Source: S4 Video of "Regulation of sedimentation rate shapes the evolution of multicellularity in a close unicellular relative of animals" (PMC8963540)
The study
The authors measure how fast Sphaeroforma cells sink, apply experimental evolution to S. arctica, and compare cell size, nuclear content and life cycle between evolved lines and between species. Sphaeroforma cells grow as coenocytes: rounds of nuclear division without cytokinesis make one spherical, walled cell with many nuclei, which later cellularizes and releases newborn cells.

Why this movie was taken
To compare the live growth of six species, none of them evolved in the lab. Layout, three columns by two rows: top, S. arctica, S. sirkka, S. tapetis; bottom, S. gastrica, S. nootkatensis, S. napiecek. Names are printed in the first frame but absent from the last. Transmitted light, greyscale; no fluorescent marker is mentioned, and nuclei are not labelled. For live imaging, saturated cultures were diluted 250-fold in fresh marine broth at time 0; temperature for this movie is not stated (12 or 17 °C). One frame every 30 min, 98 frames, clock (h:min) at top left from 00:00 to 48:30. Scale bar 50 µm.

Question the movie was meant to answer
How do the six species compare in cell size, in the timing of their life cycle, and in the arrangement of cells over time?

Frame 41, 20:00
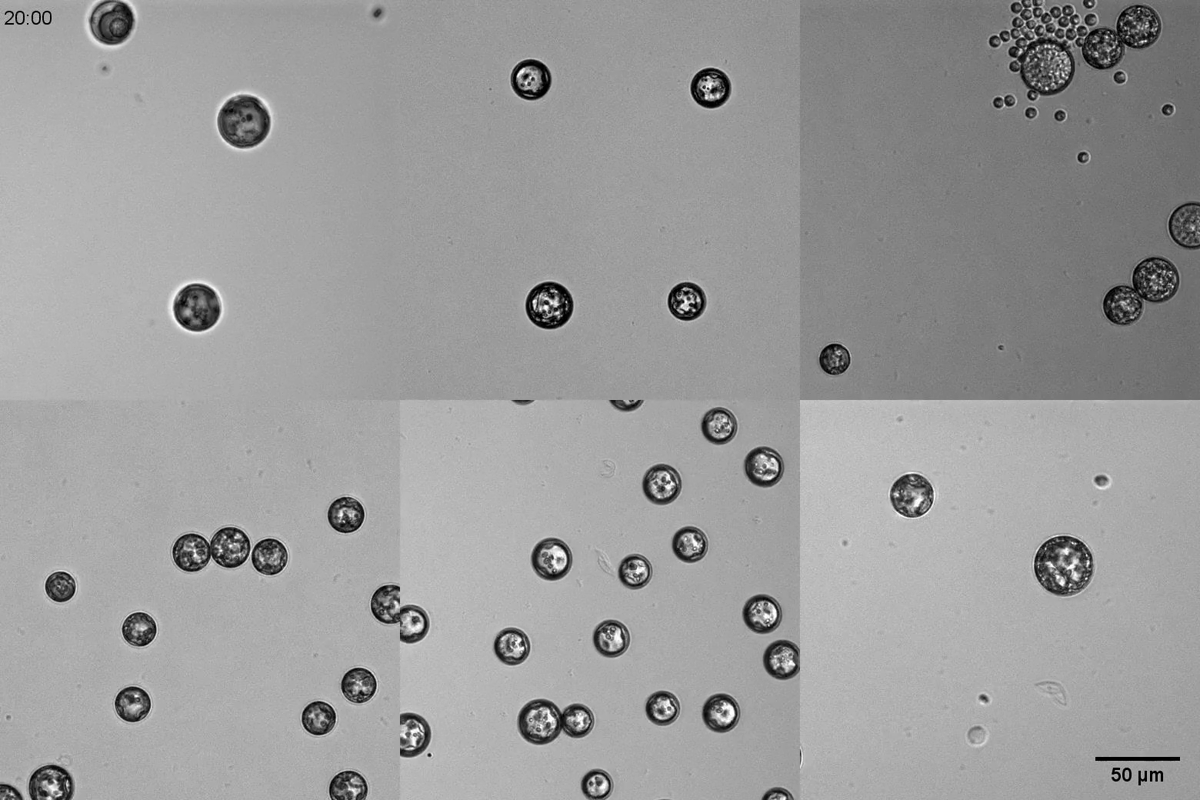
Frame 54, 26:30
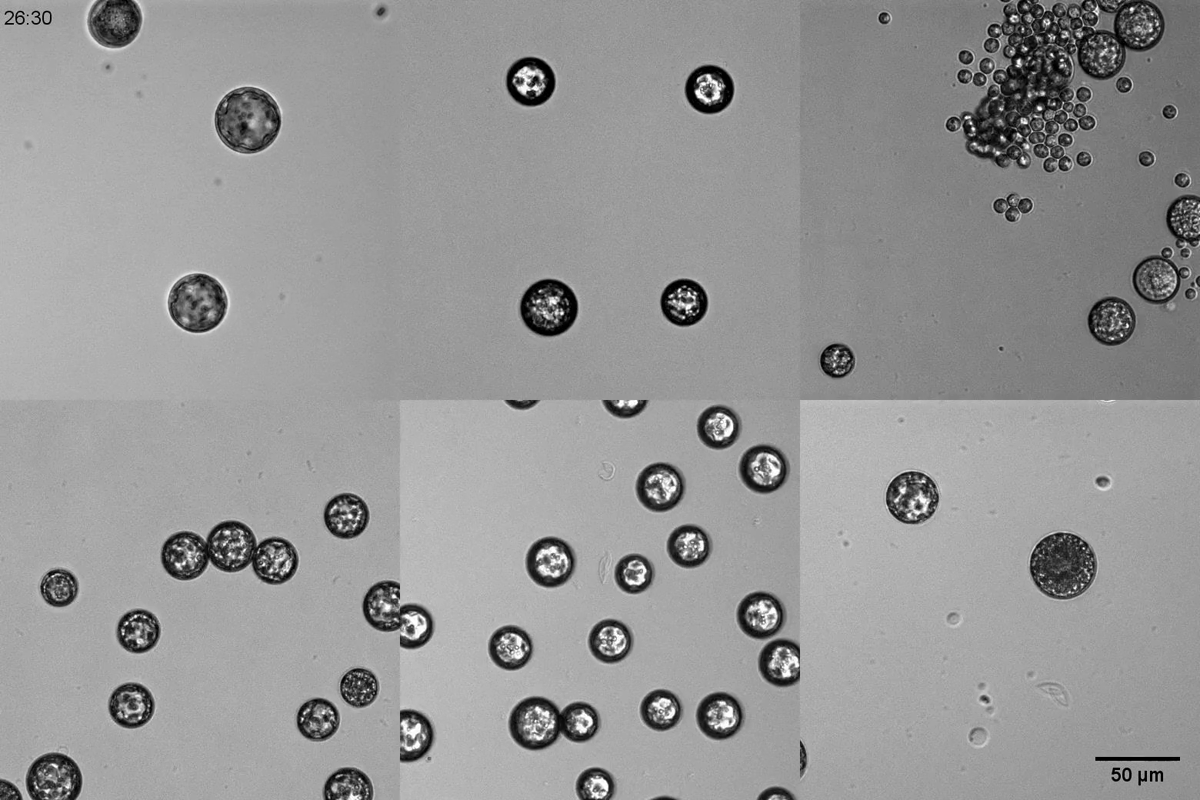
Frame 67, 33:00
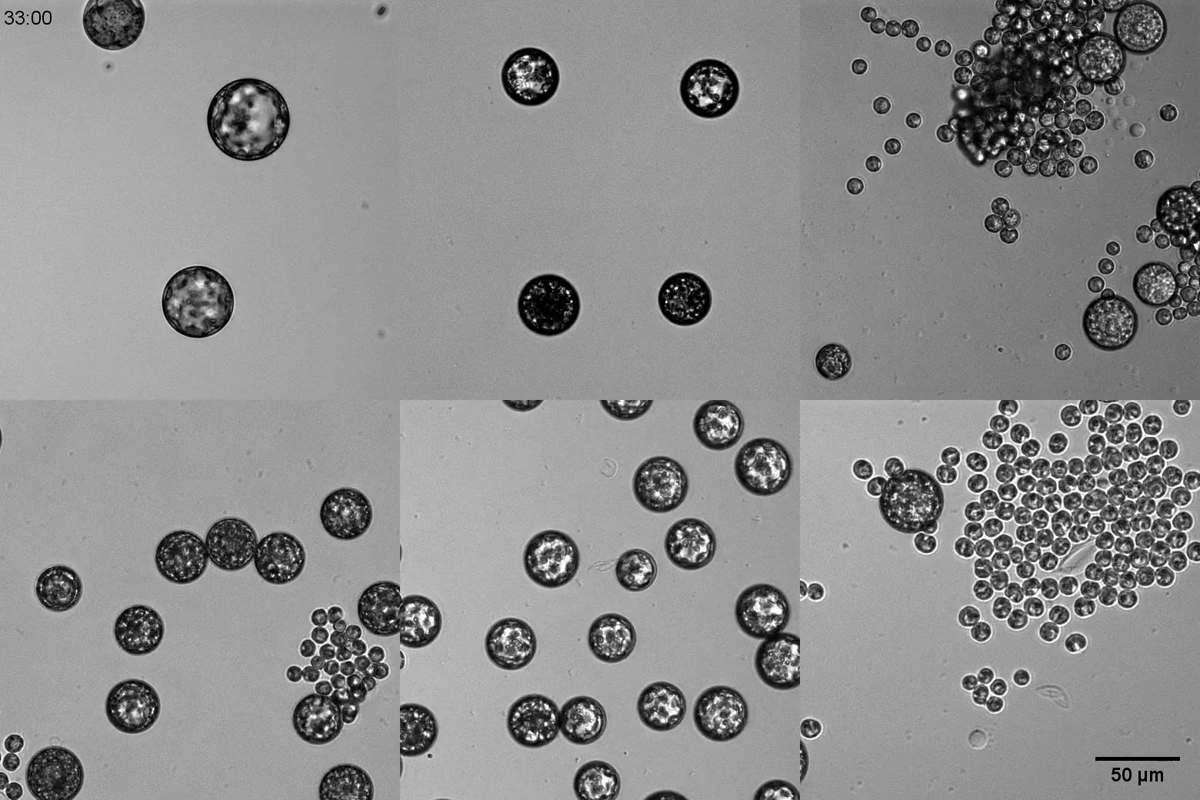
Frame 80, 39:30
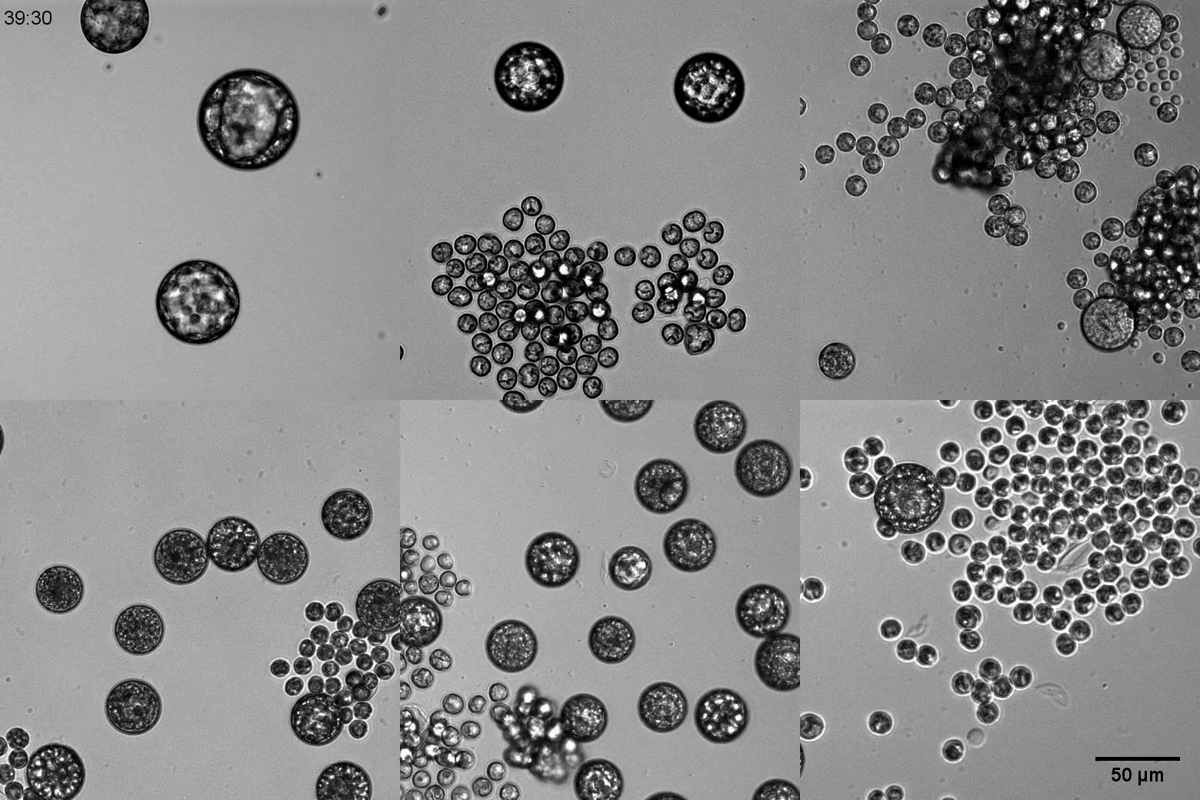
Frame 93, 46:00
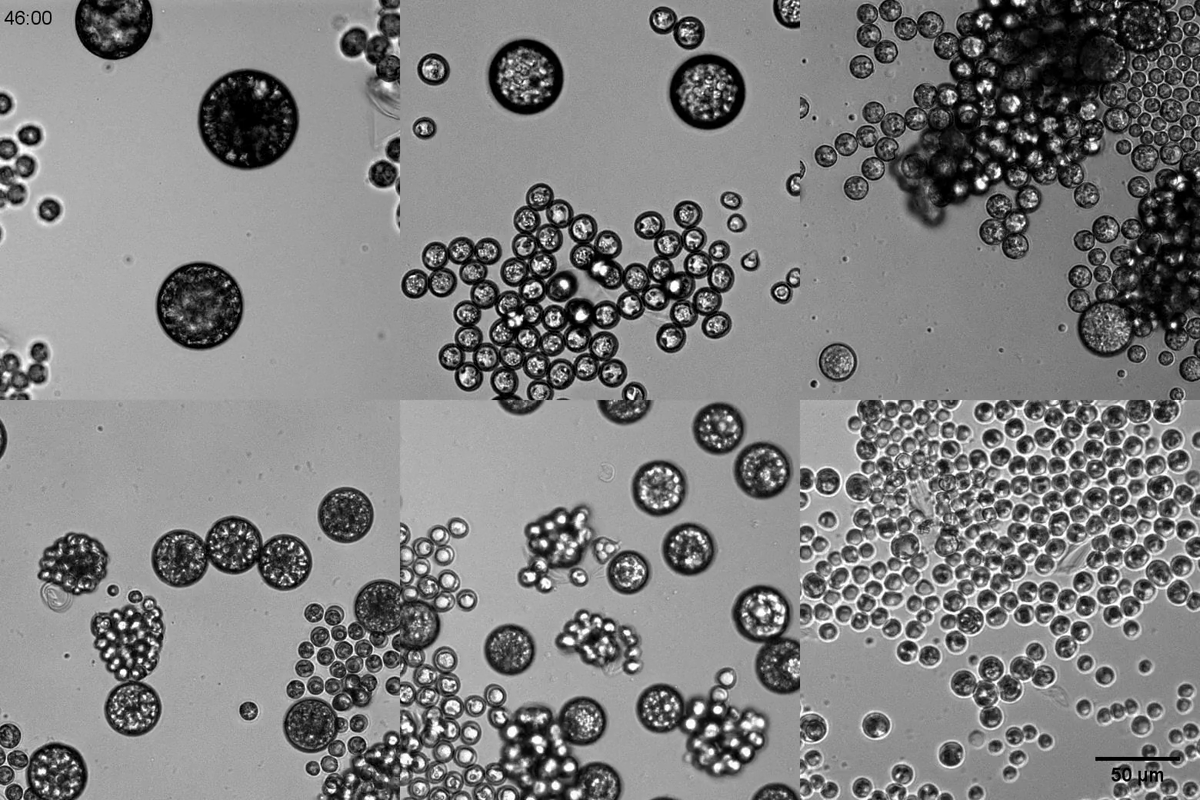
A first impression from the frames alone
Two-step release: a small batch of ~6 µm cells appears while the mother stays spherical, and a full burst of larger cells can follow hours later. Seen: more than 20 cells of about 6 µm surround the largest coenocyte by 18:00 while it stays round near 33 µm; at 23:00-23:30 it bursts into dozens of cells of about 8 µm. Small cells also appear beside other pale, still-spherical mothers (24:30-25:00, 39:30, 47:00). The other species show single bursts only. Established: S. arctica cellularizes and releases newborns as one event. Inference: S. tapetis may partition or release in two rounds, for example a cortical layer escaping first while the core continues. One genotype would then make two offspring classes (small and dispersed, larger and clumped). Twenty 6 µm cells are only about 12% of a 33 µm sphere, so the mother's diameter would fall by only about 4%, which fits its unchanged look. The source of the first batch was never seen leaving.

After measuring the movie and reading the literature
A mother cell releases its young in two waves
In one clearly seen mother cell of Sphaeroforma tapetis (and probably one of the two others that burst in view), some young cells appeared while the mother stayed round, and the rest burst out hours later; the two waves were the same size when seen side by side, so they look like one brood rather than two kinds of young.

Sphaeroforma mothers are walled spheres that divide their contents into newborn cells and let them go. In S. arctica this is described as one release. The claim is that S. tapetis releases twice and makes two kinds of young.

What could not be tested comes first: no cell was caught leaving at 30 min intervals, and nothing labels walls or nuclei. The mother as source, and a remainder already divided, are inferred.

Of three S. tapetis mothers that burst in view, one shows two steps cleanly, one probably, and one shows no first step. In the clean case a notch and one small cell appear at 17:30, a spray surrounds the mother at 18:00, and she stays round until bursting by 23:30. At least 31 small cells are detected, about 40-45 by eye. The mother is not unchanged: she shrinks from 33.7 to 31.0 um as they appear, while her neighbour does not, then swells to 36.5 um. But she had also shrunk two hours earlier with nothing outside, and another mother shrank with no spray, so shrinkage alone proves little.

The two kinds of young are not supported. First-wave cells grow from 5.7 to over 7 um before the burst. In the burst frame the waves measure 7.3 and 7.2 um (17 and 10 cells, p=0.94) and do not differ in the next two frames.

A further mother gives half the sequence: 2, 18, then 34 small cells beside her in successive frames, followed by swelling and darkening, but no burst before the movie ends. The probable case is cut by the field edge. In sampled frames, two S. sirkka, two S. napiecek and at least four S. gastrica and five S. nootkatensis bursts show no earlier spray. No other movie contains S. tapetis.

I favour staged hatching: part of one brood escapes, the rest enlarge inside and burst later. Two results cut against it: the mother swelled 1.29-fold in volume while free cells grew 1.79-fold, and her texture did not coarsen. A second round of partitioning, or cells arriving from outside the field, is not excluded.

The paper names S. tapetis asynchronous and clumping but omits it from release images and counts. The nearest opened work suggests nuclear division inside S. arctica before its single burst. A 2013 morphological study was not reachable. Dyed, isolated mothers imaged every minute or two would decide it.

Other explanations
1. Two rounds of partitioning: a cortical layer escapes, a still-coenocytic core cellularizes later (about 20%). For: A darkens with bright rim grains before bursting, and darkening precedes flip in S. arctica; free cells outgrew the mother and A's texture did not coarsen. Against: equal cell sizes at the second release, though a second round could also give equal sizes; bead-like units in B hours before it opens. Not excluded. 2. Small cells come from another coenocyte outside or above the field (about 15%). For: A lies about 35 px from the top edge; B and D are near edges; no exit seen. Against: first cell and notch on A, diameter fall in A but not E, and a spray centred beside F/E. Not excluded, especially for B and D. 3. A second mother hidden beneath (about 3%): one outline and one size trace. 4. Early opening through imaging stress or crowding (about 7%): one field. Against: other species in this movie, with sprays that would persist if present, burst without one: S. sirkka 2 of 2 mothers, S. napiecek 2 of 2, at least 4 S. gastrica and 5 S. nootkatensis bursts in sampled frames. No intact-to-burst S. arctica mother is in view in S4. A splice or display artefact is rejected: cells persist and grow.

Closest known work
Nearest opened: PMC6013282 (passages), S. arctica: newborns often have two or four nuclei, suggesting nuclear division inside cellularized coenocytes before the burst. Same: development may continue inside before release. Differs: one burst, no partial release. PMC6855841 (opened, passages), S. arctica: cellularization, flip, walls made before release, release timing variable between cells. Differs: one release per coenocyte in the passages read. PMC8963540 (source, passages): S9 mutant has a longer post-flip wait; no partial release. Left as new: partial release hours before the burst within one S. tapetis mother. Search openings only, not opened: PMC13710129, PMC4739763, PMC11153136. Marshall and Berbee 2013, cited in a check for other Sphaeroforma, was not found by the searches and may describe this.

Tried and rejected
Two size classes of young: not supported. Unchanged mother: wrong. First automatic detection counted grains and dark rims and was redone with masks; from frame 47 on that still held sub-circles, so sizes were re-tested with a stricter filter. Texture as a test of retained cells: mixed, A flat, F and C rising. Free-cell growth versus mother: came out against simple retention unless packing tightens. Fits for E after frame 60, B by partial arc, and A in frames 4-14 failed and are not used. C and D as clear first releases: not accepted. Second-batch number: heap too deep to count.

